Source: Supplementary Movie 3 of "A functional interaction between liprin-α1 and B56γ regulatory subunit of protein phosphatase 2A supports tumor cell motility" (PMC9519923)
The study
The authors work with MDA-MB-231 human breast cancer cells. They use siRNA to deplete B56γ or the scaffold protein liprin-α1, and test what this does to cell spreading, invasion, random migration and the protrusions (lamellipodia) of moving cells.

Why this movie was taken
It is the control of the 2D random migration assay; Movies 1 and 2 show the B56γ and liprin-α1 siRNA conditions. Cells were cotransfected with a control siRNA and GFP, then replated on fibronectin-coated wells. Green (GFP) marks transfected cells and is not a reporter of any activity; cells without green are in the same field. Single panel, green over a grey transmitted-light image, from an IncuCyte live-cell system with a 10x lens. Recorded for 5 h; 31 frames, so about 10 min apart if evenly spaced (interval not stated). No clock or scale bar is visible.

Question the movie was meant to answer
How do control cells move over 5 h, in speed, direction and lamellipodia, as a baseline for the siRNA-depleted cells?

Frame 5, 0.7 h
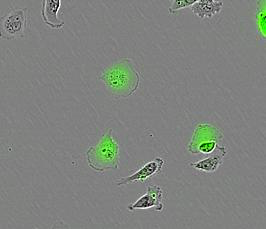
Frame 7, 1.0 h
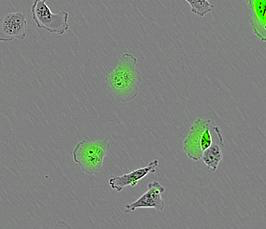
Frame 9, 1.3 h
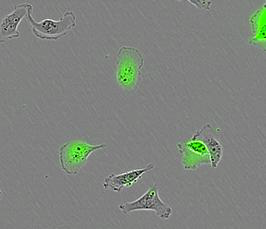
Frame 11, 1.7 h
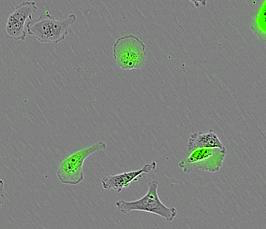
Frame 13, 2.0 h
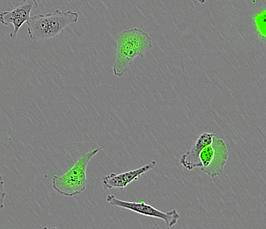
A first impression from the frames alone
Two crawling cells rotate around each other in one sense for over four hours. Seen: after leaving the elongated cell, the GFP cell stays with one neighbour. Its lamella points successively to every side of the pair, always in the same rotational order (counter-clockwise as displayed). It makes a full turn by about 2.8 h and roughly half to three quarters of another by 5.0 h. Its thick nuclear body stays at the contact, and each cell spreads into space the other has left. Established: contact inhibition of locomotion would predict separation, and sustained doublet rotation is best known for epithelial pairs or confined cells. Turning of neighbours has also been reported in this cell line. Inference: contact may suppress protrusion at the interface, leaving each front free to slide along its outer side, so the two polarities lock into a yin-yang state without any confining pattern.

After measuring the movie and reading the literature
Two touching cancer cells circle each other
In the control movie one of three pairs of touching breast cancer cells turned around each other about 1.6 times in the same direction in just over four hours, a behaviour already described for 57 pairs of this same cell line.

What is missing first: the cause of the rotation cannot be tested in this movie, since nothing reports adhesion or Rac activity, and only one pair rotates fully, out of three touching pairs in the control and about six contacts in the three movies.

That one pair is clear. Between frames 5 and 31, 4.3 h, the line joining the two cell bodies turns 584 degrees counter-clockwise as displayed, 25 of 26 steps in that sense. An automatic mask angle gives 636 degrees with 4 small reversals, and the GFP lamella sweeps 651 degrees. The reader's full turn by 2.8 h holds for the lamella; the bodies complete theirs about an hour later. Turning nearly stalls when the cells are pulled furthest apart and then resumes, though that link is weak on one pair.

The angle is relative and no frames repeat, so drift or splicing cannot make it. Two lone cells change polarity in both senses, net-to-total 0.06 and 0.17 against 0.76 for the paired cell, although one of them turns a good deal in velocity. Random-sign steps never give so much rotation, but strongly persistent unbiased turning does in 7-24% of runs, and a 6-frame block test gives p = 0.06. One pair thus excludes back-and-forth swapping without memory, not a lucky persistent run.

The other pairs are less tidy. The top-left control pair turns one way, reverses, and nets 87 degrees. A tip-touching control pair does not orbit before one cell divides. A liprin-depleted pair makes a clockwise half-turn and parts; the B56g movie shows no clear rotation.

The source paper shows this pair only in its first hour, in Fig. 3b, without comment; its searched text, Fig. 4 and Supplementary Information do not treat pair rotation.

The literature settles novelty. PMC8491951 tracked 57 doublets of this same line in sparse, unconfined culture and found that they almost invariably rotate, mean period 305 min with a broad spread, with occasional reversals and slower turning when stretched. Our pair, about 160 min, fits that spread.

The reader's mechanism, contact suppressing protrusion at the interface, fits the outward lamella but is untested. A Potts model without contact inhibition gives rotating doublets; a phase-field model with front repolarization and strong adhesion also can. What remains new is one pair with a visible lamella: an illustration, not a finding.

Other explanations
1. Chance run of persistent but unbiased turning: about 0.1. For: AR1 memory 0.7-0.9 gives p = 0.07-0.24; 6-frame blocks p = 0.06; a second control pair reverses. Against: 25 of 26 clicked steps one way; 57 published doublets do this.
2. Intrinsic turning of the GFP cell with a passive partner: about 0.04. For: a lone control cell has +515 deg of velocity turning. Against: its polarity steps are 16 plus and 14 minus; the unlabelled partner puts out its own lamella; the paper on this line says isolated cells do not rotate.
3. Artefact (drift, repeats, swapped labels): about 0.01. Against: relative angle, no repeats, GFP identifies one cell throughout.
4. Mechanism, within the best explanation: adhesion plus self-propulsion plus velocity alignment, no contact inhibition: about 0.4, not separable here. It reproduces rotation with occasional reversals; simulated mean period 213 min against 305 min measured. The reader's type of mechanism (front repolarization with strong adhesion) sometimes gives persistently rotating pairs in another model, on stripes. Other or mixed: 0.2.

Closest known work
PMC8491951 (opened), PLoS Comput Biol 2021: nearest. Same: MDA-MB-231, sparse unconfined 2D culture, sustained rotation of touching pairs (57 tracked for at least 212 min), slower when stretched, pairs from division or random encounter. Differs: centroid tracks and a Potts model, no GFP; says it has no data on contact inhibition or polarity coupling. Left as new here: one pair whose GFP lamella can be followed around the contact.
PMC5161303 (opened): phase-field model; front repolarization with strong adhesion sometimes gives persistently rotating pairs; simulation on stripes, not this line.
PMC4205601 (tried, not in the open collection): known only from its citation in PMC8491951 as rotation under confinement.
PMC9943890 (search opening only): freely expanding T84 colonies rotate unconfined; colonies, not pairs.

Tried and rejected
- First segmentation took lamella for body and split the unlabelled cell; replaced by clicked bodies and a revised mask.
- Second rotating pair in the control movie: not found. Top-left pair reverses, net +87 deg; spindle pair does not orbit.
- Comparison of siRNA conditions: too few pairs.
- The reader's point that sustained rotation is best known for epithelial or confined cells: not a novelty argument, since it is published for unconfined pairs of this line.
- Opposite sense in Movie 2 as proof against fixed handedness: dropped, it is one half-turn under a different siRNA.
- Background phase correlation: scattered offsets up to about 2 px, unreliable on bare background and irrelevant to a relative angle.
- Not run: blind second clicking, simulation of touching crawling cells, many-pair statistics (no data).

